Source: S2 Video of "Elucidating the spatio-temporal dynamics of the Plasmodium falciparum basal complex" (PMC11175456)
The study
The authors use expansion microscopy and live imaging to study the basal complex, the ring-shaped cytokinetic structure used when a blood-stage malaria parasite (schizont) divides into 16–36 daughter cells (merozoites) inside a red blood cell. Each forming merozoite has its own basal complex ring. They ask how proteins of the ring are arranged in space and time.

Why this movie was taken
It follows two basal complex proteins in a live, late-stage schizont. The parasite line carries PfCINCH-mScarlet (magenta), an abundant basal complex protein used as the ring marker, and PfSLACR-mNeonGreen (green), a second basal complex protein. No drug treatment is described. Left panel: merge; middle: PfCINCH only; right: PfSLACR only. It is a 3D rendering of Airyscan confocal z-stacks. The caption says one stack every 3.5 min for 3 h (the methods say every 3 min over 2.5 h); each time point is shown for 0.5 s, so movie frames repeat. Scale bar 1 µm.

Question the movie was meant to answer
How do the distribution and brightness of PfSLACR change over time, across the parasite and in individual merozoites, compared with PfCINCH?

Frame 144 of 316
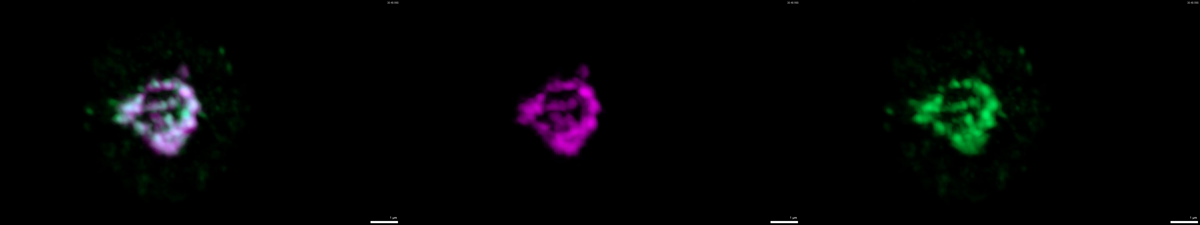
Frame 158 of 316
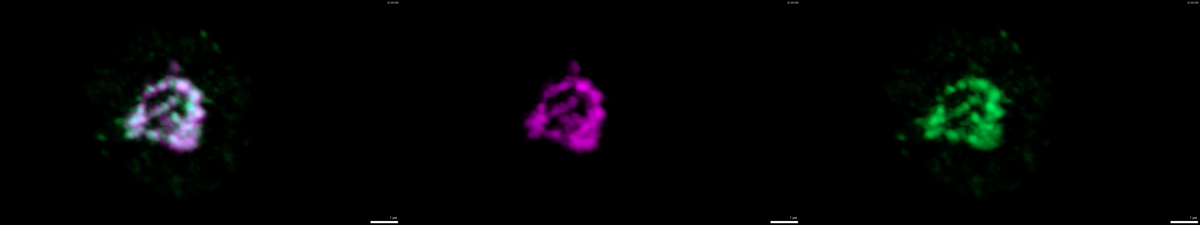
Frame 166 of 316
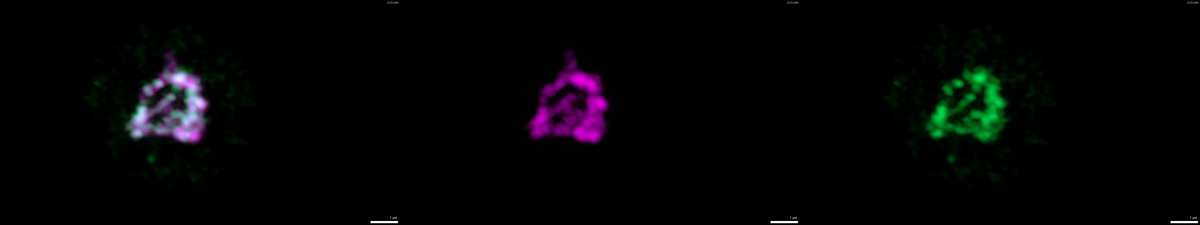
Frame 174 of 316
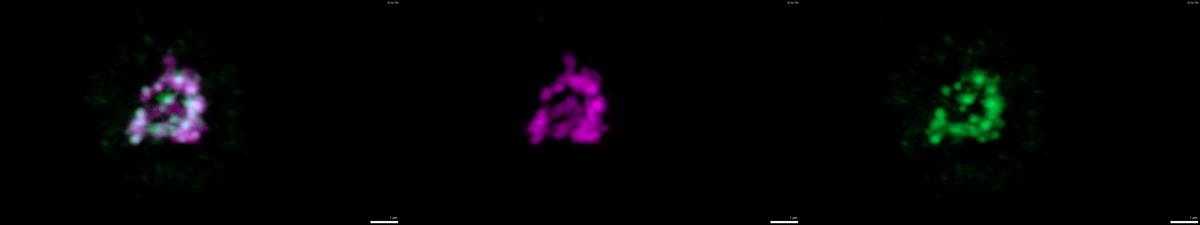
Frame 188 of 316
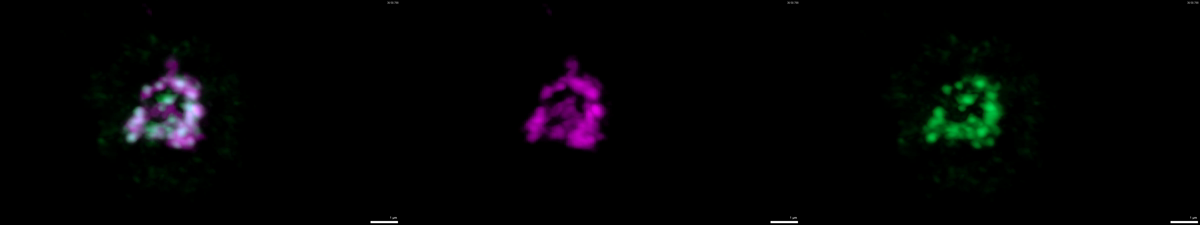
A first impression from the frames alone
PfSLACR loss is region-by-region, not a uniform decline across the schizont. Frames: the lobe turns PfCINCH-dominated by 159-189 while the flank keeps both proteins, and arch beads still carry PfSLACR at 212-234. Earlier measurements gave the lobe about half to two thirds of PfCINCH while the flank stayed near nine tenths to parity. Knowledge: daughters share one cytoplasm until late, so a purely global timer would predict similar loss everywhere. Inference: removal is probably gated locally, for example by ring maturation or depth-dependent geometry. Caveat: PfSLACR fringes often lie on the same side at flank and arch, and PfCINCH fringes on the lobe side, so a small offset exaggerates the edges even if it cannot explain the broad lobe deficit.

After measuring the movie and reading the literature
Daughter-cell rings shed a protein unevenly
In one dividing malaria parasite, daughter cells lose a division-ring protein unevenly rather than all together, which the source paper already reports; whether whole neighbourhoods of daughters lose it as a group was not established.

Tests the claim needs and cannot have here: per-ring 3D ratios, depth correction and swapped tags. This is one schizont in a rendered projection.

At the end of blood-stage division each merozoite's basal complex ring holds PfCINCH, with PfSLACR in a cup just basal to it. The first reader saw SLACR leave a lobe while flank and arch kept it, and proposed locally gated removal.

The lobe/flank contrast is real in the pixels. At 203 the SLACR/CINCH ratio is 0.53 in the lobe and 0.94 in the flank. Relative to frame 129 the flank stayed ahead in all 300 draws of region edges and channel offset. Viewpoint changes inside time points moved the lobe by at most about 0.1.

Much of the detail fails. The flank lost half its SLACR in one step, 203 to 211, with CINCH intact. The arch fell to the lobe's level. The flank side was brighter in SLACR long before the window. The lobe is mixed: its outer half drops to 0.15 while its inner half stays near 0.7, probably because released SLACR lies there. That also undoes an argument I first made, that the lobe and flank curves cross; it is not secure and I withdraw it.

What still speaks against a uniform decline is bead-to-bead spread, which exceeded a simulated uniform decline at 3 of 3 frames tested, with 11-15 beads each. Overlying released SLACR may inflate it.

Is the unit a region or a ring? Neighbouring beads were no more alike than shuffled ones within the window, but the test would have caught a half-versus-half pattern only 25-73% of the time. MyoJ, the partner protein, declined faster on one side in S1. S3 and the central schizont of S4 do not visibly reach loss. Regional order is neither shown nor excluded.

The paper already holds the main result. It states that removal is uneven and segmentation not entirely radially symmetric. Fig 4B, from this video, shows the pattern apparently mirrored; Fig 4D plots individual merozoites. Fig 3 and S2 Fig count negative merozoites, and S3 Fig has a second SLACR schizont. Fig 2's cup offset explains fringes but is too small for the broad deficit (inference). I found no spatial map there.

Best account, inferred: staggered shedding into the probable residual body, seen at low resolution as regions. Volume EM also shows daughters differing in attachment to the residual body, with an E64 caveat. Cause and local gating are untested.

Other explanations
1. Uniform decline with fixed regional offsets (depth, tag brightness). For: the left/bottom difference predates the window. Against: relative to frame 129 the flank stays above the lobe at 203 in all draws, and bead spread exceeds the uniform-decline simulation. Sole cause: 0.08.
2. Channel misregistration. For: 0-2 px offset and coloured fringes. Against: 3 px shifts leave the lobe/flank ranges at 189 apart. Sole cause: 0.02.
3. Viewpoint or rendering. For: the view changes at 129-203. Against: ratios barely differ between 144 and 158, and Fig 4B shows the pattern from a mirrored view. Sole cause: 0.05.
4. Posterior-cup geometry. For: the lobe's outer half is SLACR-poor and its inner half SLACR-rich; Fig 2 shows the basal offset. Against: Fig 2D/H medians are roughly 0.2 um expanded, so about 0.05 um real, 1-2 px here (inference), too small for the broad deficit. Contributor, 0.3.
5. Regional coordination. For: MyoJ gradient in S1, left 0.97 to 0.25 and right 1.20 to 0.60 by frame 165, Moran p 0.002 at 150 and 0.003 at 210. Against: no clustering detected in S2 at 144-241, and 12 of 15 S1 frames tested gave p above 0.06. The S2 test is weakly powered. About 0.2.

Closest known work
PMC11175456 (opened, source) is the nearest: same movie, same protein, uneven merozoite-level removal. Left over as new: only the position and order of loss, here in one schizont and not shown to be regional.
PMC7302870 (opened, passages): volume EM shows asynchronous final nuclear division and eight merozoites still attached to the residual body at PVM rupture, so daughters differ in separation; possible E64 artefact; no SLACR.
PMC10727503 (opened, passages): U-ExM atlas following CINCH; passages read do not address SLACR removal.
PMC5477499, PMC6522492, PMC4760376 (abstracts only): Toxoplasma myosins and division synchrony; PfCINCH; a basal complex transmembrane protein.

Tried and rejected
Saturation: rejected. Channel offset as sole cause: rejected. Viewpoint: limited to about 0.1 in ratio. Curve crossing as proof against a uniform decline: withdrawn after the region-edge test and lobe split. Neighbour clustering: not detected at 144-241, with power only 0.25-0.73; S2 frames 256 and 271 gave p 0.046 and 0.009, where the central blob overlaps beads and many frames were tested. Arch as retention zone: rejected. Time stamp: illegible. Literature searches found nothing closer.

